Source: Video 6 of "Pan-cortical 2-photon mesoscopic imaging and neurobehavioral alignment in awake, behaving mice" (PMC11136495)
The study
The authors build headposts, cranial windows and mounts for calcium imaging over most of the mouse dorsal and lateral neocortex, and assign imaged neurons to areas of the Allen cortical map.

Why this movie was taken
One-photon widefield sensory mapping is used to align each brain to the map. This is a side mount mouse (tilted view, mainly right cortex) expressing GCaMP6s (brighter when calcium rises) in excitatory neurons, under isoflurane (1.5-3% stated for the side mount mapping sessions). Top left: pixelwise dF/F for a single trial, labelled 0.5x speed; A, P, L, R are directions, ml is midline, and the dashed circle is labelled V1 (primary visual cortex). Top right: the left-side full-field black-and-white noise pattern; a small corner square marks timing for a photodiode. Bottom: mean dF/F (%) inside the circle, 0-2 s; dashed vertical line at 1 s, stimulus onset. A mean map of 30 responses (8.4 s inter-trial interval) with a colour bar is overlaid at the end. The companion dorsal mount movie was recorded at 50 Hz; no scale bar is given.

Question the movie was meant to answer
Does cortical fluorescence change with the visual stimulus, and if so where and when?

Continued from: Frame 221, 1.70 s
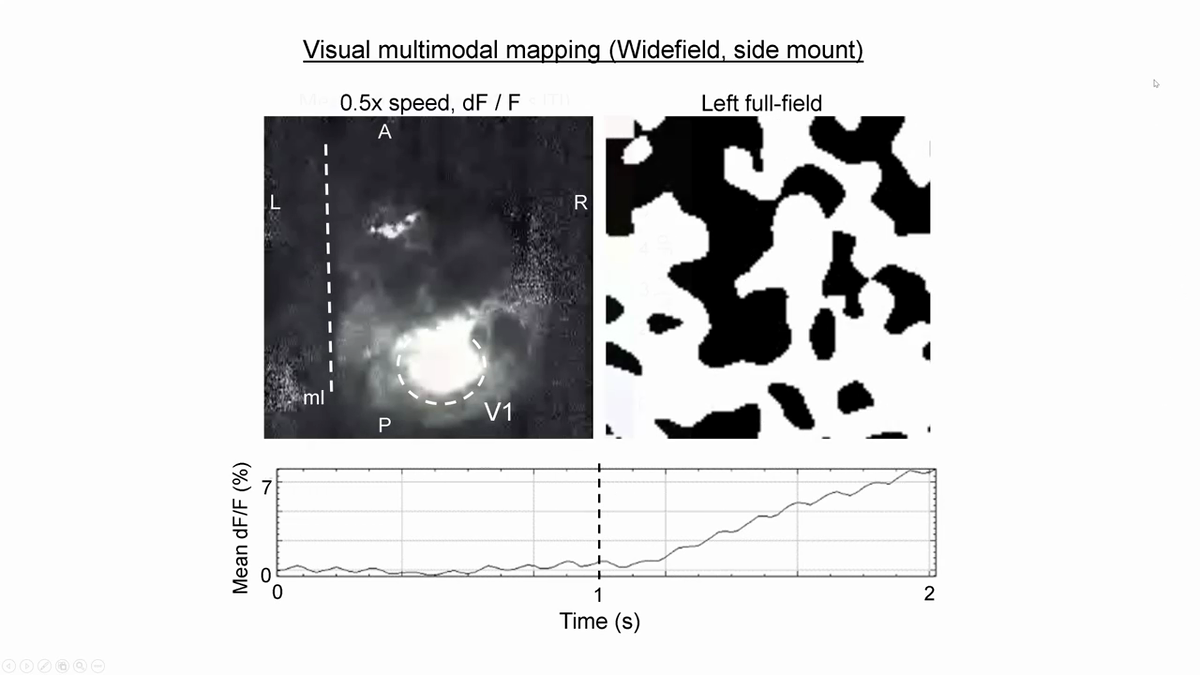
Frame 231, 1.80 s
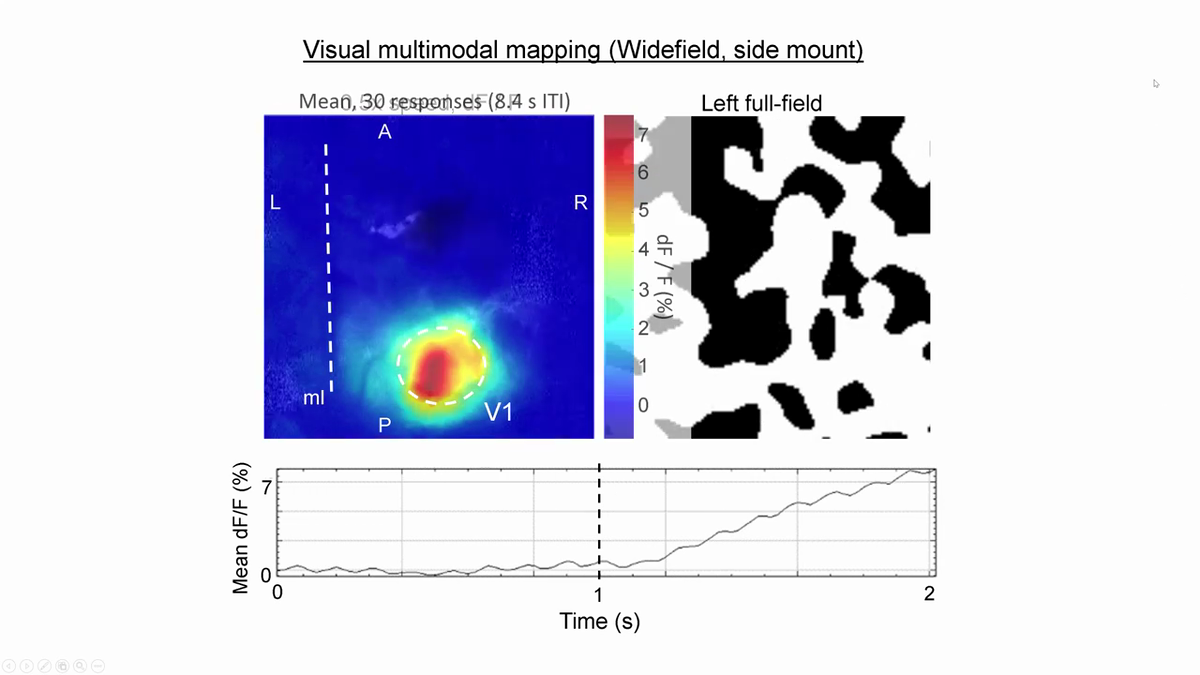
V1 excitatory neurons respond reproducibly to the left-field noise. As the 30-response average replaces the single trial, a strong focus remains over the circled area, while most anterior cortex sits near 0%. The time window averaged is not given, so this is a map of where cortex responds, not further calcium rise.

The average reveals structure that the saturated trial display hid. Medial V1 reaches at least 6-7%, in a core elongated anteroposteriorly, while lateral V1 is nearer 4-5%. Medial visual cortex in mice represents the more temporal, peripheral visual field, so a screen on the left could drive medial V1 best, though uneven expression or the tilted view may contribute.

The surrounding signal falls to about 1-2%, which could combine higher visual areas with scattered light. The area beside V1 that looked dark in the trial still responds weakly. It stands out less mainly because the outer part of the lateral band is now about as weak, so that part was probably particular to the example trial. A vessel or poorly responsive zone remains possible. The anterior site is fading with the single-trial image, which supports its being unrelated to vision, but the crossfade is unfinished.

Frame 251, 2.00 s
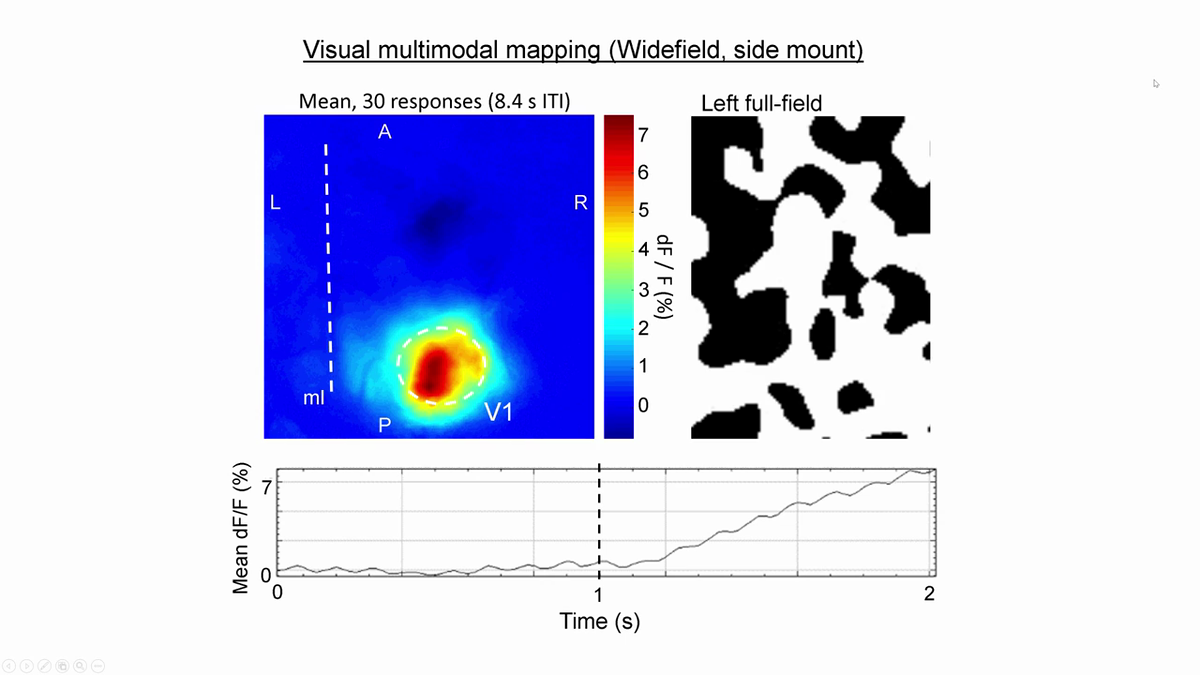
V1 excitatory neurons emerge as the dominant, repeatable site of visual response now that the 30-response mean fully replaces the single trial. The anterior site and lateral speckles have vanished, as expected for pulse, motion or noisy pixels not locked to the stimulus. With the overlay gone, the medial V1 core reads about 7.2%; lateral V1 is nearer 5%. The circle as a whole averages about 5%, below the 8% at which the example trial ended, so that trial was stronger than average or the mean includes earlier times.

The surround is uneven: a 1-2% shoulder reaches from V1 almost to the midline, while signal falls off faster laterally, apart from an anterolateral bulge. Scattered light alone should be more symmetric, so medial higher visual areas probably contribute, perhaps with retrosplenial cortex, where retinotopic maps also extend (PMC5218535). The separate lateral band is not confirmed.

A patch of anterior cortex just lateral to the vanished site falls to about -0.7%, at the bottom of the displayed scale, perhaps from blood-volume absorption or reduced firing. The example trial shows no comparable dip there. The map and trace together answer the question: fluorescence rises mainly in V1, clearly by 0.2-0.3 s after onset in the example trial.

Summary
Light from the left visual field drives right V1 through the retina and thalamus, and recurrent excitation probably amplifies it. Spikes let calcium into excitatory neurons, and GCaMP6s sums it slowly. Before onset, mean dF/F in V1 stayed near 0-1% on the trace, with a ripple of about 8.6 per second that is probably heartbeat-linked (isoflurane-anesthetized mice average about 544 beats per minute, or 9 per second; PMC8558381), and a weak rise began at about 0.5 s trace time. The noise pattern appeared at 1 s on the trace (movie 0.60 s). V1 probably began responding by about 0.2 s after onset and was clearly active by 0.2-0.3 s (movie 0.75 s). Mean dF/F then climbed in pulse-like steps to about 4% at 0.45 s, 7% at 0.84 s and 8% near 0.95 s. Activity filled V1, and weaker signal spread toward the midline and anterolaterally, probably including higher visual areas. The near-midline signal stopped growing about 0.7 s after onset while V1 and the anterolateral band kept rising, so it is probably not just light scattered from V1. Playback then froze, and the 30-response mean showed a reproducible response centred on V1.

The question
Yes: fluorescence rises with the left visual stimulus, mainly in right V1, from about 0.2 s after onset and still rising near 1 s. The answer is clear for V1. Movie frames at 0.00 and 0.60 s show the low baseline and onset, 0.75 and 0.85 s the rise past every earlier crest, and 1.08 s the continued gain. The 2.00 s mean map shows that the location repeats.

The answer is partial for exact latency, because pre-stimulus drift, ripple and slow GCaMP6s blur one trial; in other isoflurane-anesthetized mice V1 first responds electrically at about 56-74 ms (PMC3504086). It is also partial for higher visual areas, because scattered light contributes and the outer lateral band is weak in the mean. Peak and duration are unanswered: the trace ends during the response.

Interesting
1. Medial V1 responds most in the mean (about 7.2%, versus about 5% laterally), although the single trial first brightened at a lateral spot already visible before onset. Medial V1 may be driven best by the peripheral left field. Moderately sure; expression or tilt could contribute. Test with small stimuli at mapped positions, and compare with baseline fluorescence.

2. V1 calcium probably rose before onset, which could be a spontaneous burst that primes the response. The study's side mount whisker example shows a similar small rise before its stimulus, so chance, trial choice or a shared physiological drift must be considered. Low confidence from one trial. Test by sorting many trials by pre-stimulus level, adding blank trials, and recording EEG, ECG and a hemodynamic reference channel; the ECG would also test the ripple's cardiac origin.

3. A patch of anterior cortex, just lateral to the pulsing site, falls to about -0.7% in the mean, the bottom of the displayed scale. It could be visually triggered suppression or blood-volume absorption. Low confidence, because the example trial shows no such dip and the averaged time window is not given. Test with calcium-independent excitation, blank-trial averages and local electrode recordings.

